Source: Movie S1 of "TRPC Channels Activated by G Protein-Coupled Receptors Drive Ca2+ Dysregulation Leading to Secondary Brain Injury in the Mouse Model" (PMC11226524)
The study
The authors use mice lacking Trpc genes to test whether TRPC cation channels, coupled to Gq-type receptors such as the glutamate receptor mGluR1, take part in calcium loading of cerebellar Purkinje neurons, in glutamate toxicity and in the growth of brain injury after focal ischaemia.

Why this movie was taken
It is the wildtype example for the glutamate experiment, to be compared with a Trpc3 knockout slice. An acute parasagittal cerebellar slice (400 µm) from an adult mouse, injected with AAV-GCaMP5g at postnatal day 3, is imaged by confocal microscopy at room temperature while 4 mM glutamate is superfused for 5 min. GCaMP5g reports calcium (brighter when calcium rises). The signal just before glutamate has been subtracted, so the image shows change from baseline; the blue-white-red colours presumably code intensity, but no key is given. One panel; 6 images per minute (10 s apart), no clock. Labels: ML, molecular layer (Purkinje dendrites); PL, Purkinje neuron layer. The arrowhead is not explained. Scale bar 100 µm. The labelled opening frame may be a still, not the first time point.

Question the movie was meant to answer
Does calcium change in wildtype Purkinje neurons during glutamate application, where, and with what time course?

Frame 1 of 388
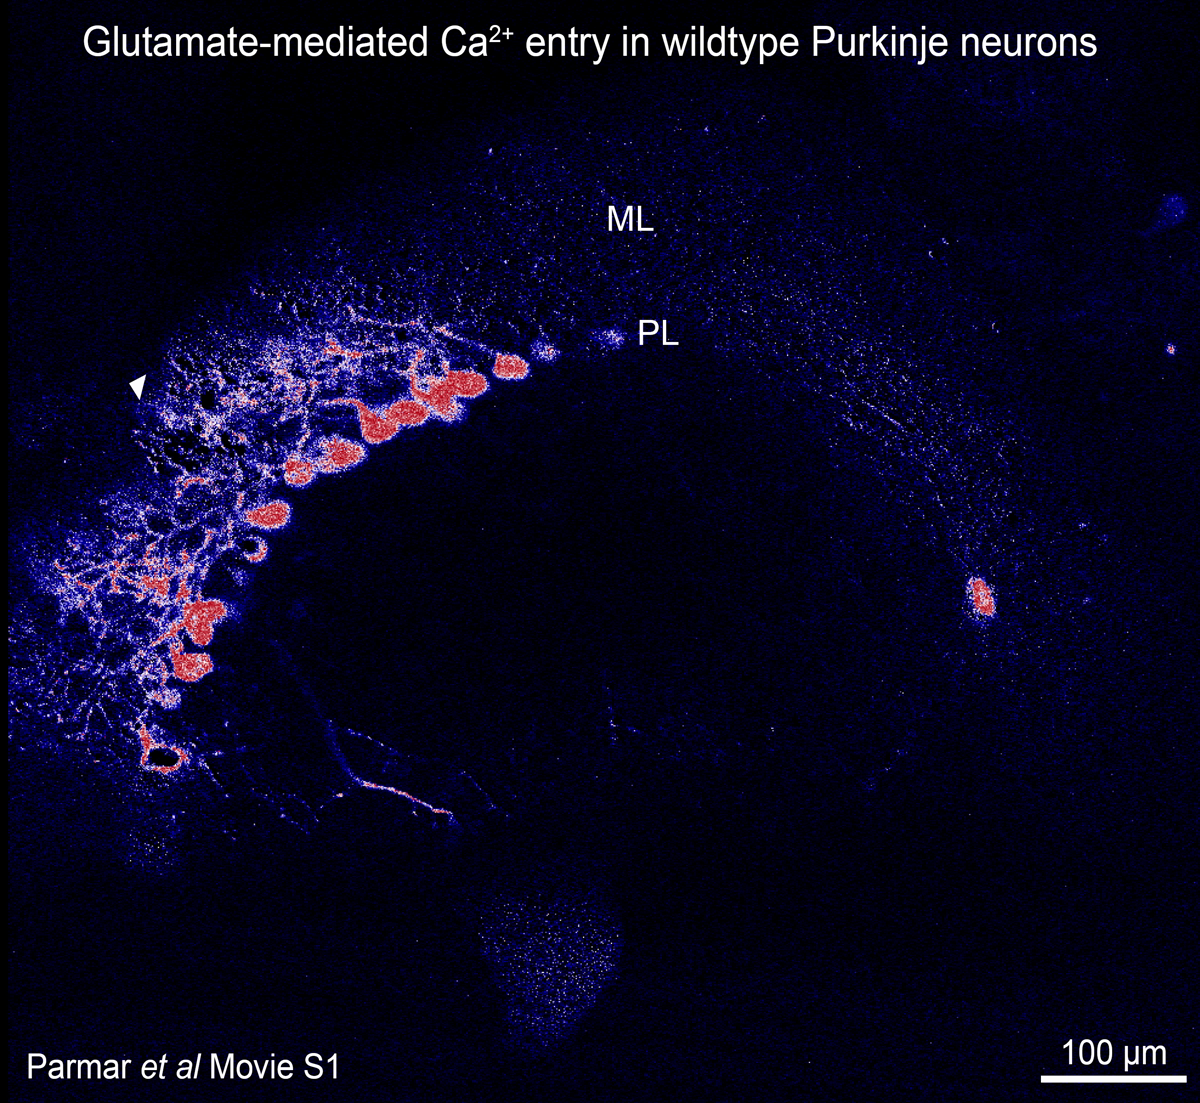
Purkinje neurons are the sole output of the cerebellar cortex. Their somata line up in a single row (PL), their flat dendritic trees spread into the molecular layer (ML), and their axons run inward through the granule cell layer. Parallel and climbing fibres excite the dendrites with glutamate, normally in brief, local pulses. From other work, AMPA receptors depolarise the cell and open voltage-gated calcium channels, while mGluR1, through Gq, releases stored calcium and opens TRPC3, and pumps then restore low calcium. Bathing the slice in 4 mM glutamate overrides that control, roughly mimicking ischaemic glutamate overload, and tests how a wildtype cell with TRPC3 loads calcium.

Here calcium is already well above baseline in a run of neighbouring Purkinje neurons, with strong GCaMP5g signal in somata and proximal dendrites and a finer, patchier rise in distal branches. As a pre-glutamate image should be nearly blank after subtraction, this is probably a still from the response, so it gives no onset time. Two somata show only a rim, perhaps because the indicator is excluded from the nucleus or because a bright baseline was subtracted. The stretch of the layer with almost no signal may lack indicator rather than a response. A thin process deep to the somata, probably an axon, also carries signal.

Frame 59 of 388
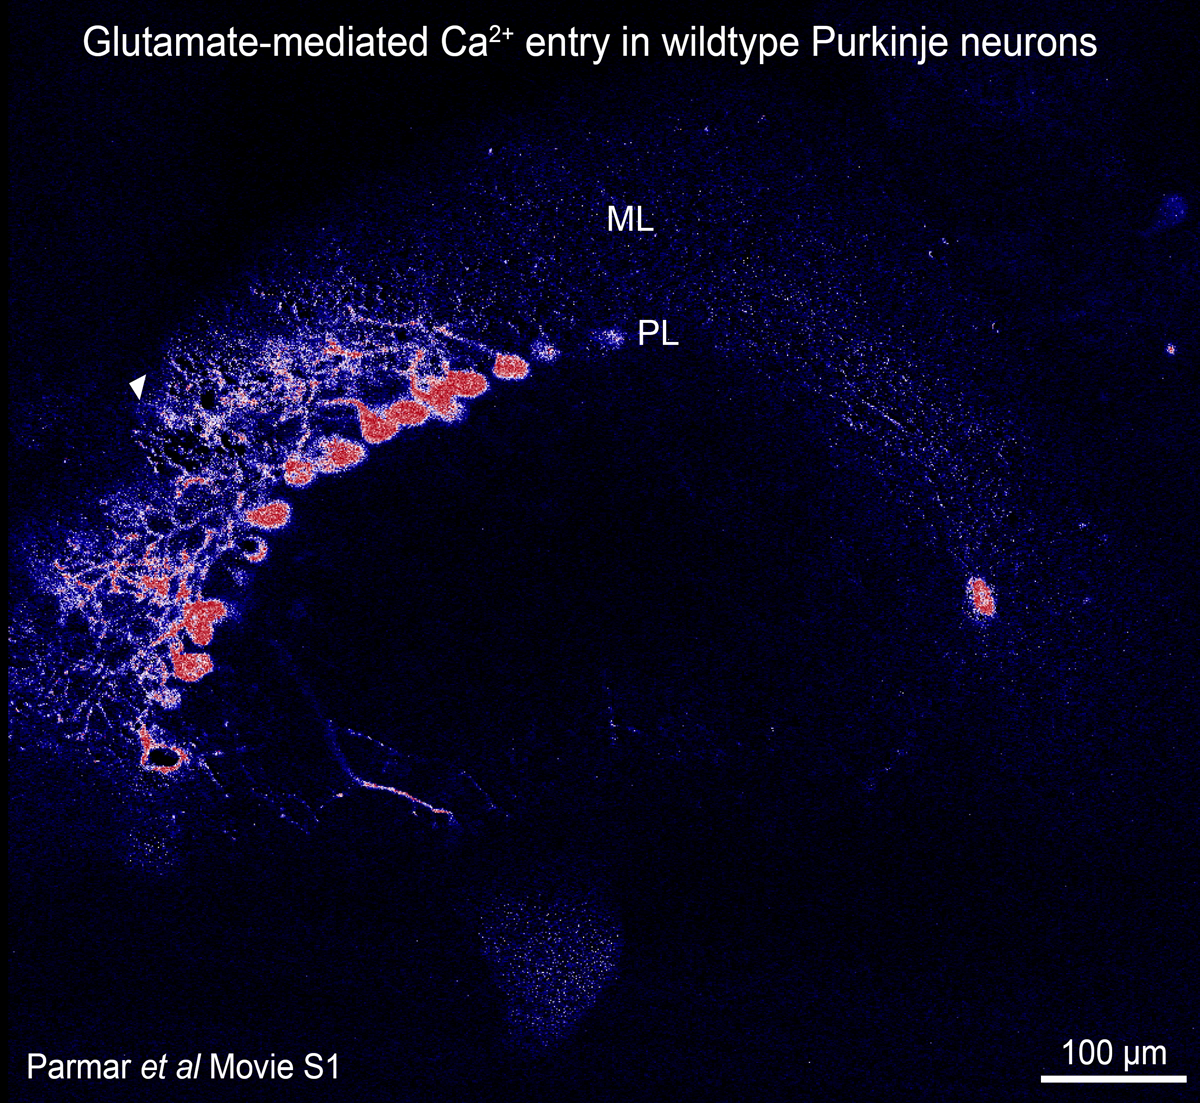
The Purkinje neurons give no new information about their calcium here, because the same image is being held. Every soma, dendritic branch and deep process keeps the same GCaMP5g signal, down to the fine speckle in the molecular layer. Living neurons could not do this: even at a steady calcium plateau, detector noise and small shifts in entry and pumping would change the speckle from one image to the next. This supports the earlier suspicion that the labelled opening is a still from the response.

The unchanging signal should therefore not be read as sustained calcium loading or failed clearance. At 10 s per image, these frames would also span almost 10 minutes, longer than the 5 min glutamate application, so frame number cannot be used as time in this stretch. Onset, spread between soma and dendrites, and recovery all remain to be seen.

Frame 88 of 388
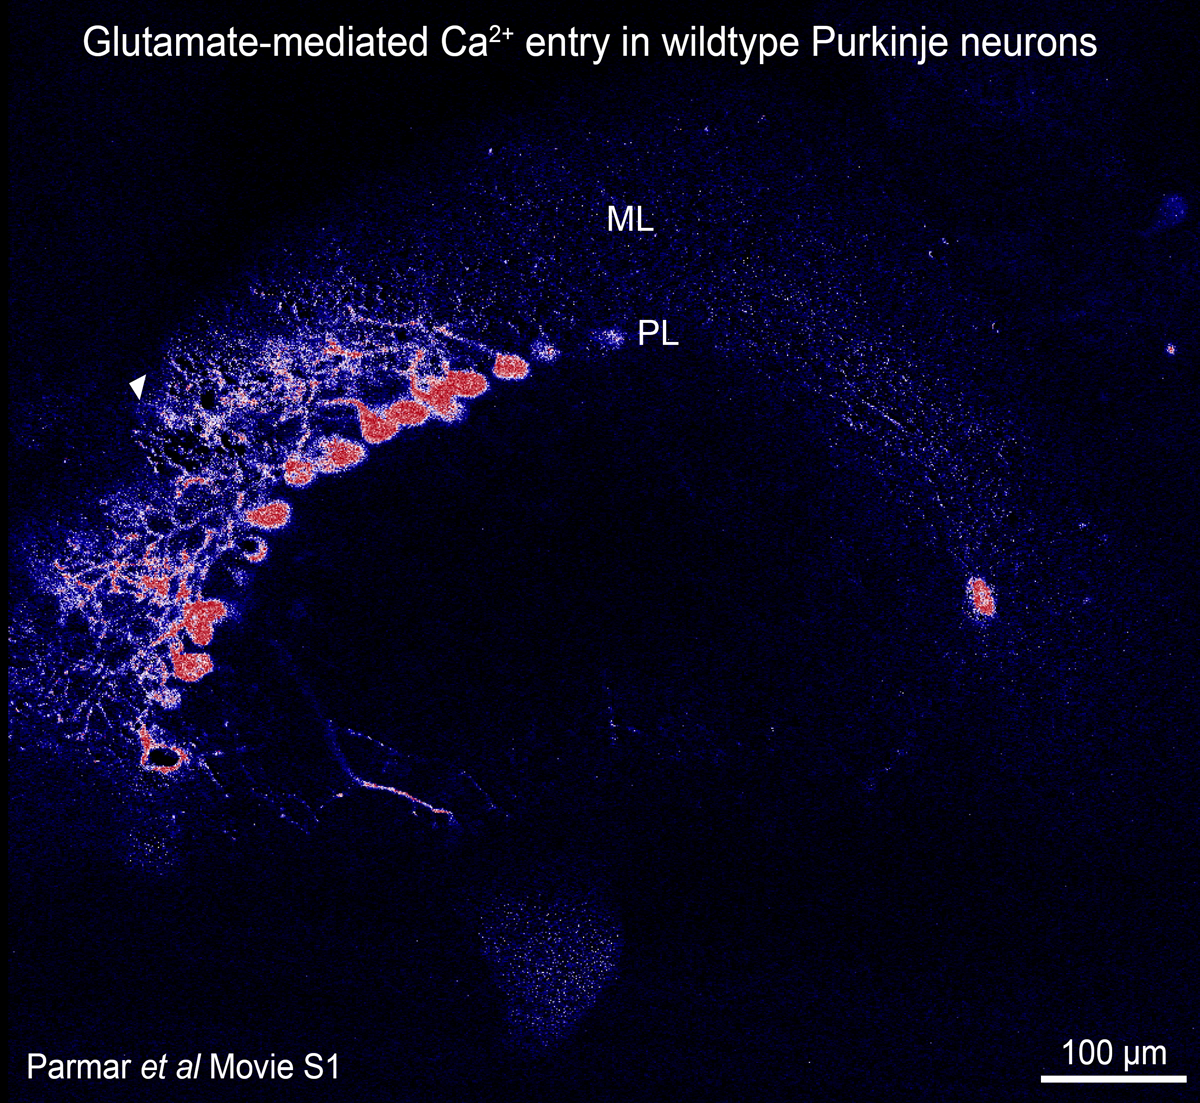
The Purkinje neurons show no change in calcium over this interval, because the same response image is still being held. The GCaMP5g signal is identical in the somata and dendrites, and even the fine molecular-layer speckle matches, so there is still no evidence on the rate of calcium entry or clearance.

The held image does bear on where glutamate acts. One isolated soma, far along the Purkinje layer from the main cluster, also has strongly raised calcium, so the response is not confined to one patch of the slice. Because glutamate was superfused over the whole slice, the nearly silent stretch between them more probably reflects patchy AAV expression than cells that glutamate failed to reach or activate. Cells lying out of focus, or damaged during slicing, could look the same, and without a baseline image the movie cannot yet separate these.

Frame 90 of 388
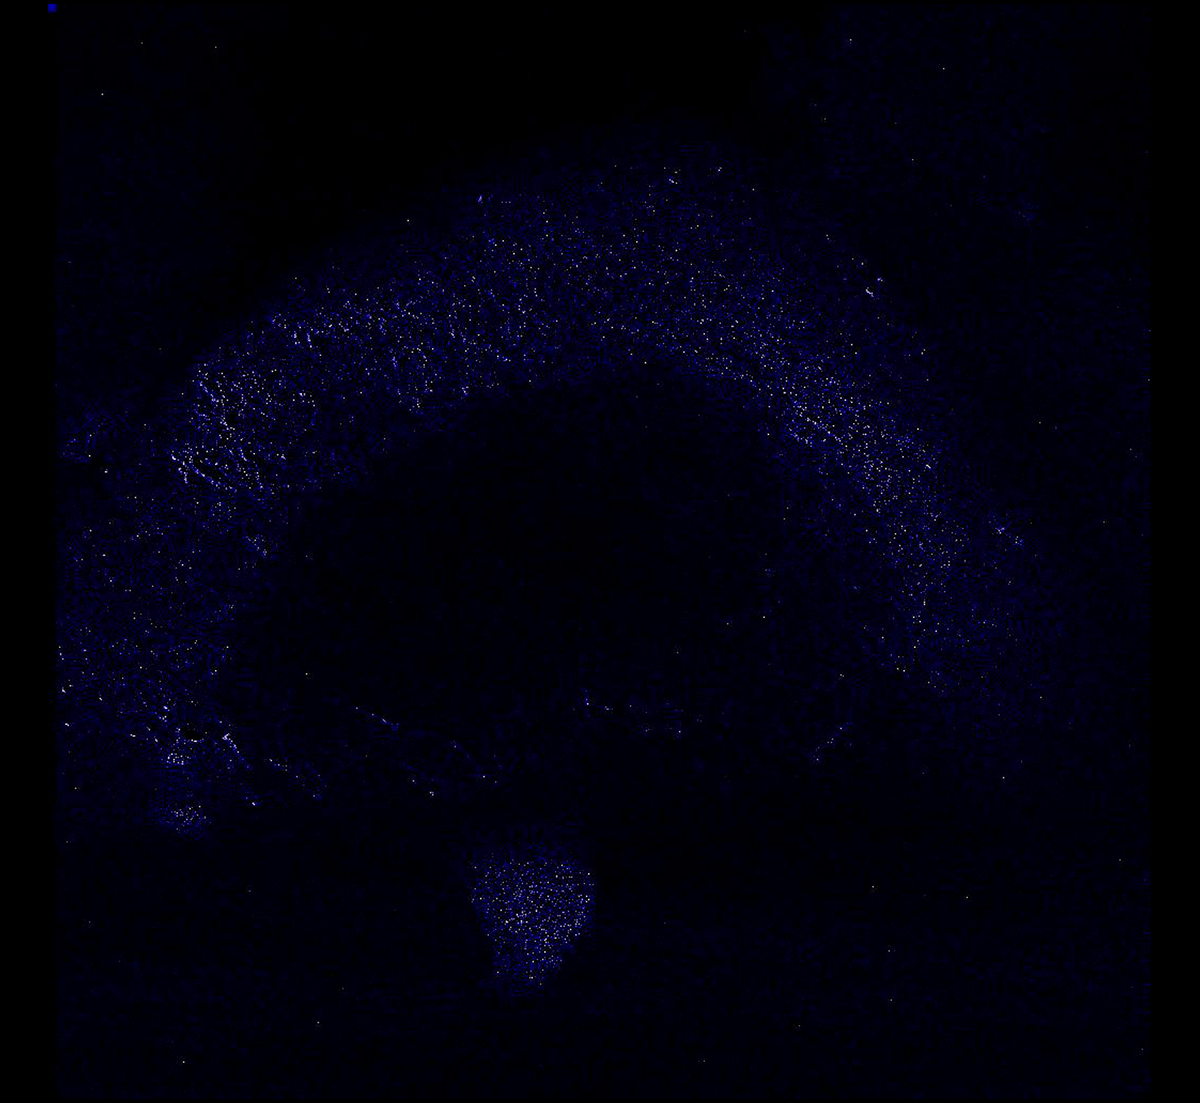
The Purkinje neurons now appear near their resting state, with little calcium change from the pre-glutamate level. No soma stands out along the Purkinje layer, and the branching dendritic signal is gone. This is a cut from the held response still to what is probably the start of the recording, so it shows neither calcium clearance nor recovery. It supports the earlier reading that the somatic and dendritic signal in the still was a response to glutamate. Pumps and buffers are presumably holding calcium low in these cells.

Sparse speckle remains along the whole molecular layer and in a patch deep to the lobule. It is probably noise or slight movement left after subtracting tissue that fluoresces at rest, though small spontaneous dendritic transients cannot be excluded from one image. The faintest molecular-layer speckle in the still may therefore not have been a calcium rise. Because speckle also covers the weakly responding stretch, that tissue may contain some indicator, or simply autofluoresce, so lack of expression there is less certain.

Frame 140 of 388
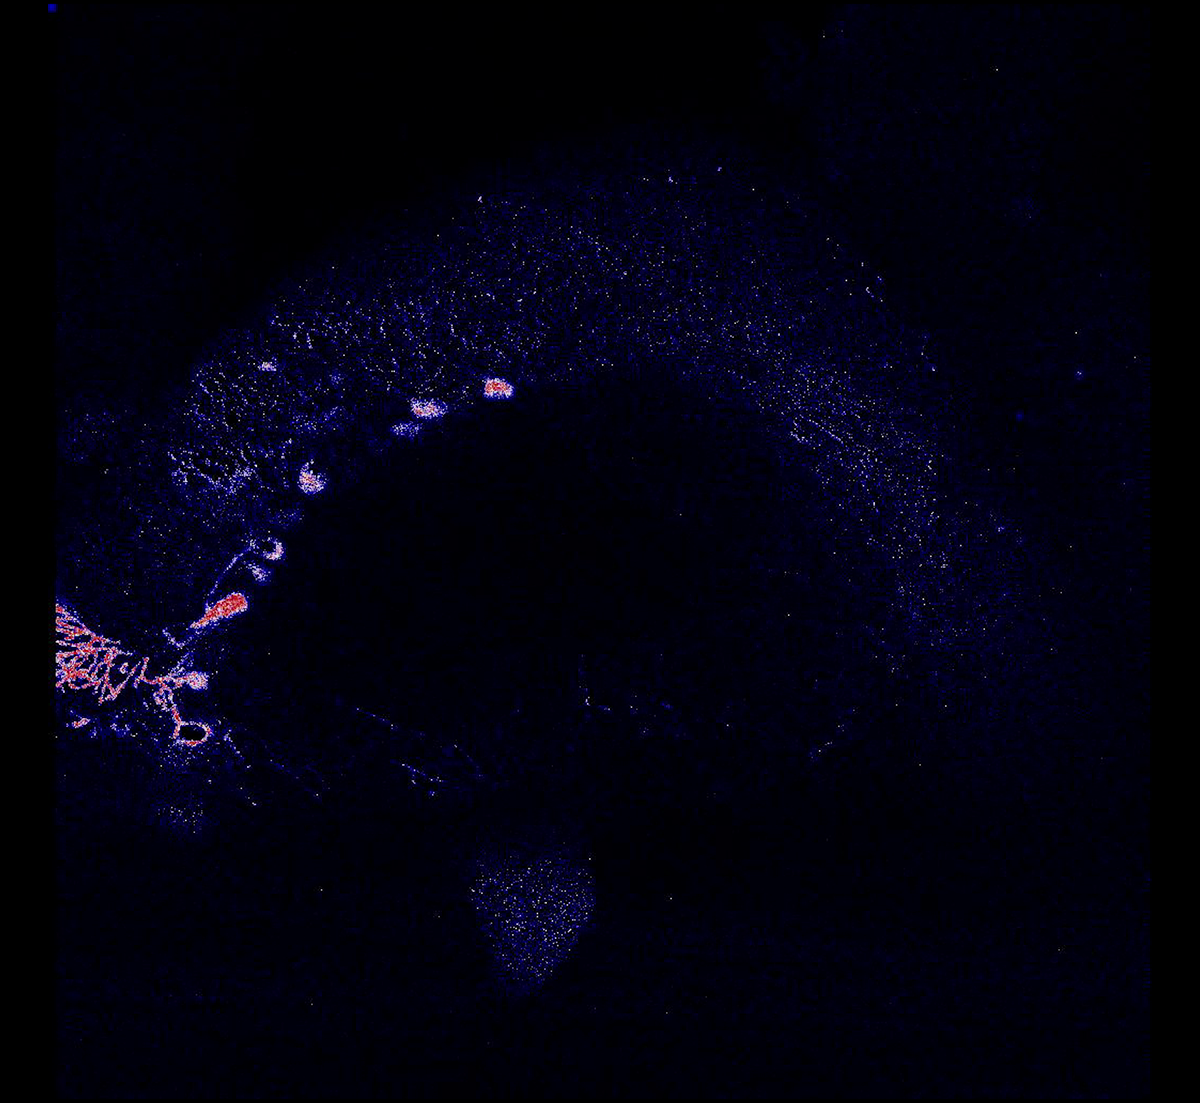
The Purkinje neurons now begin to load calcium, starting from a quiet baseline that holds through the first half of the interval. GCaMP5g signal appears first in a few dendritic branches and proximal dendrites at one end of the responding row, while somata further along brighten only faintly. The signal then fills much of one dendritic tree and strengthens in several somata, so cells and compartments load at different rates. AMPA-receptor depolarisation opening voltage-gated channels, mGluR1-driven store release and TRPC3 entry probably combine; wildtype images alone cannot separate them. The stagger may reflect uneven glutamate arrival through the thick slice, differing cell depth or health, or local dendritic excitability, rather than cell-to-cell spread.

The far side of the lobule still shows no response, and the deep speckled patch has not brightened. Because the speckle stays identical at first, images are probably repeated across frames, so frame count likely overstates elapsed time.

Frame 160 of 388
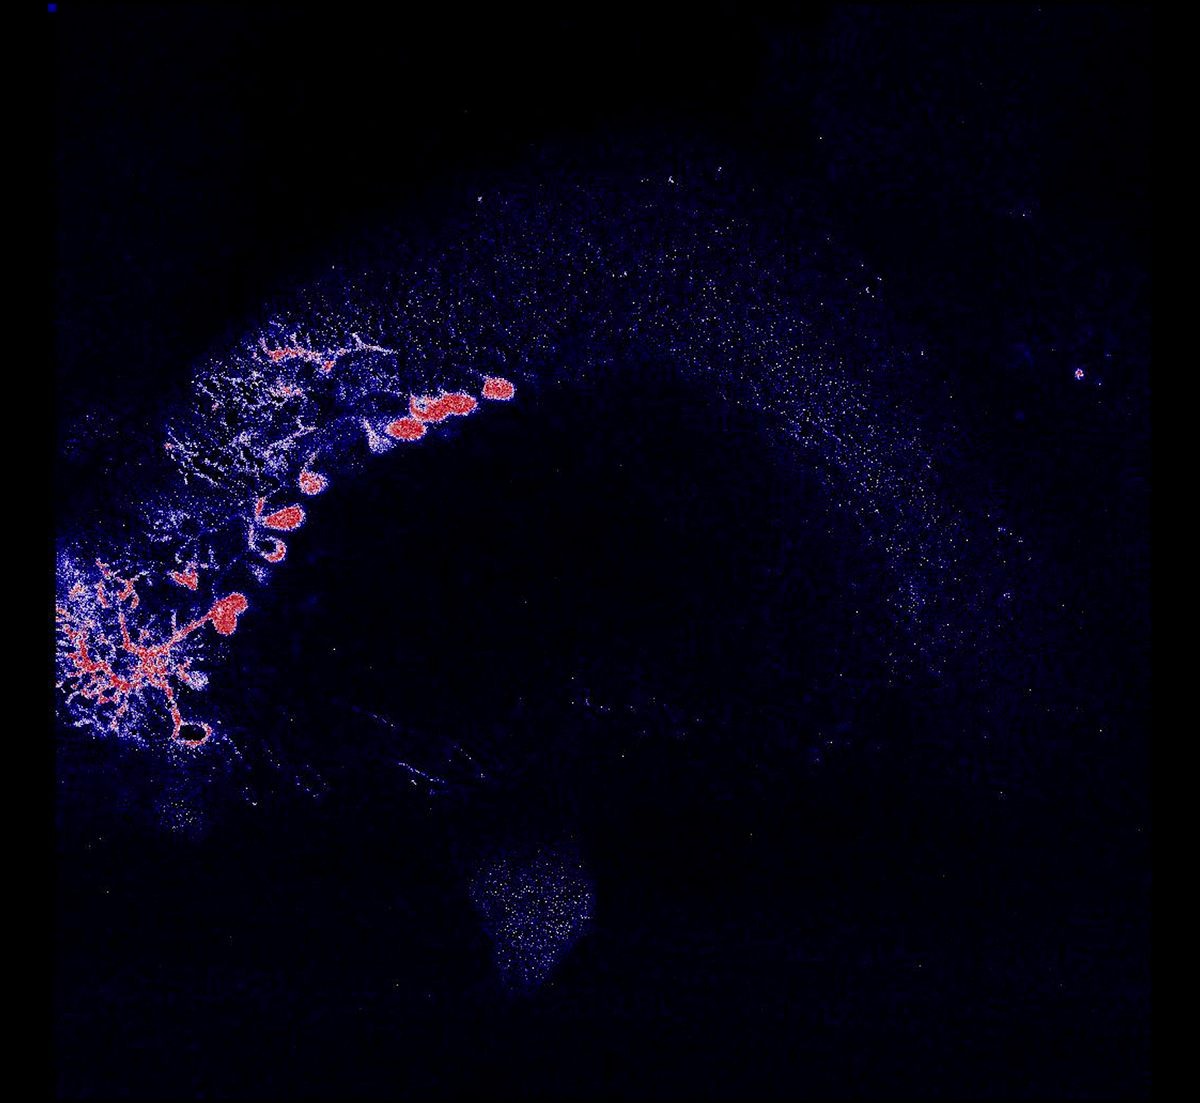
The Purkinje neurons are moving from scattered onset to widespread calcium loading. Somata that were faint now give strong GCaMP5g signal, and new ones join between them. Near the cells that responded first, signal fills a main dendrite continuous with a soma and extends through a broader tree. Calcium entry and store release are evidently outpacing removal, probably because sustained depolarisation recruits voltage-gated channels alongside mGluR1 and TRPC3.

Each compartment follows its own course. A branch in the outer molecular layer brightens with no visible trunk leading to it, which suggests local dendritic loading, although the trunk may lie out of focus. In the earliest tree, the trunk later stays strong while some densely loaded fine branches weaken, perhaps because thin branches clear calcium faster or excitability shifts. One soma remains a rim around a sharp dark core about 18 by 9 µm. Other strongly loaded somata show no dark nucleus, so a baseline too bright to subtract is at least as likely as nuclear exclusion.

The far-side speckle and the deep patch still do not respond, favouring residual noise or autofluorescence. Each image appears to be held for about ten frames, so this recruitment took roughly 20 s.

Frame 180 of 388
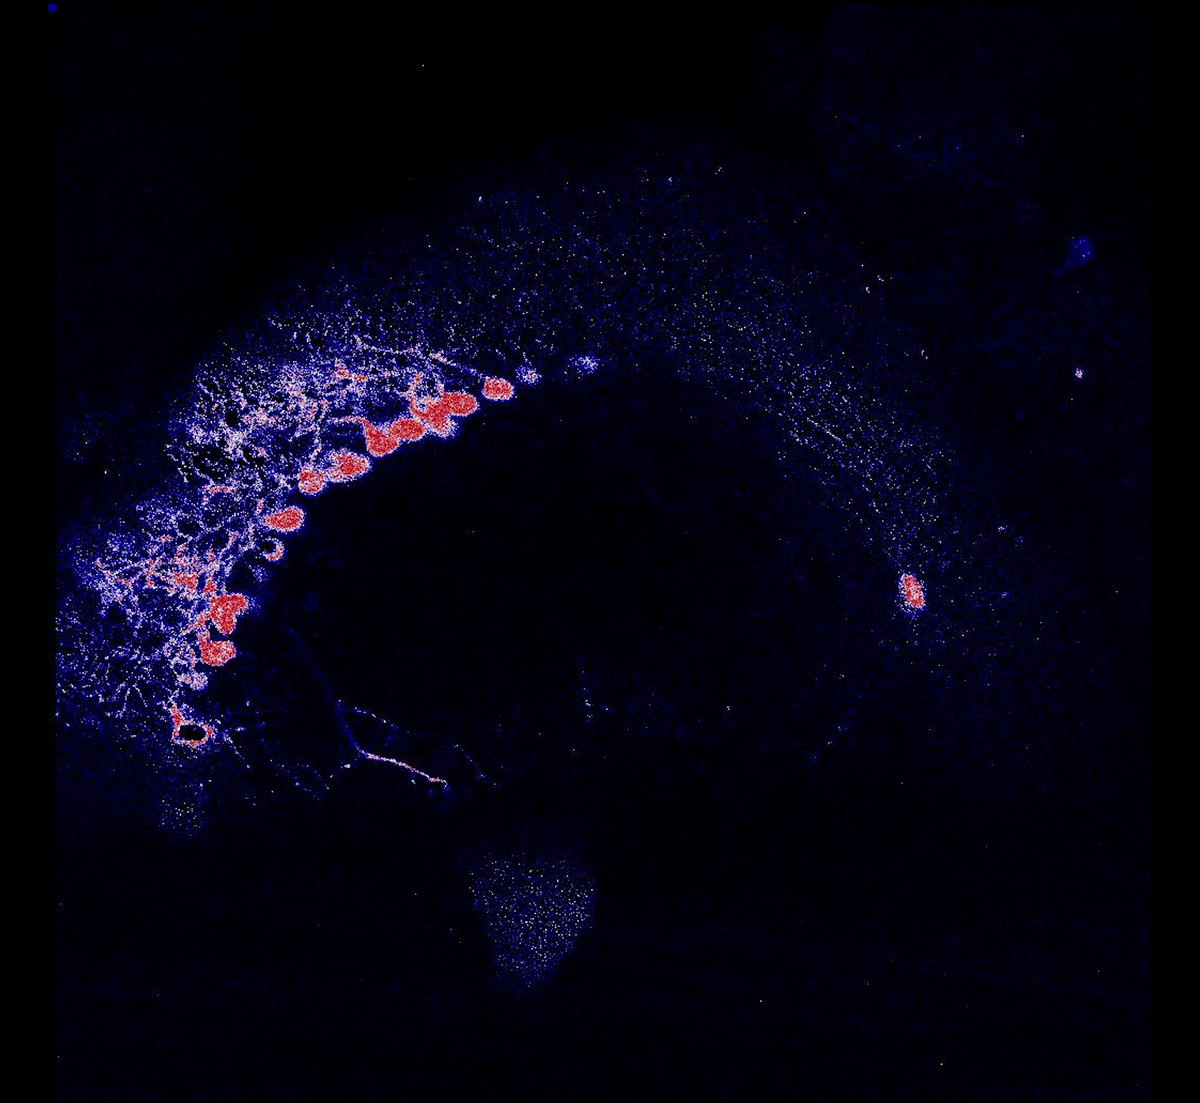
The Purkinje neurons are now loading calcium in more cells, while dendritic calcium is already falling in the earliest tree. There, signal in the main trunk and thick branches weakens and then breaks into faint speckle, yet the adjoining soma stays strong. Thin dendrites, with more membrane per volume, may clear calcium faster, or their channels and mGluR1 signalling may be inactivating; swelling could also move the tree out of focus. Other trees are still filling.

New somata fill gaps in the row, and two faint ones extend it along the Purkinje layer. A soma at the early-responding end loads only now, about 40 s after its neighbour, so position alone does not set the order. The isolated far-side soma rises from a small signal to a strong one, although the speckle around it stays unchanged, and a faint soma appears beyond the lobule.

The deep process fills from its Purkinje-layer side until it meets a distal stretch that was already bright. It is probably an axon, with calcium entering as the cell depolarises. Two new images span about 20 s.

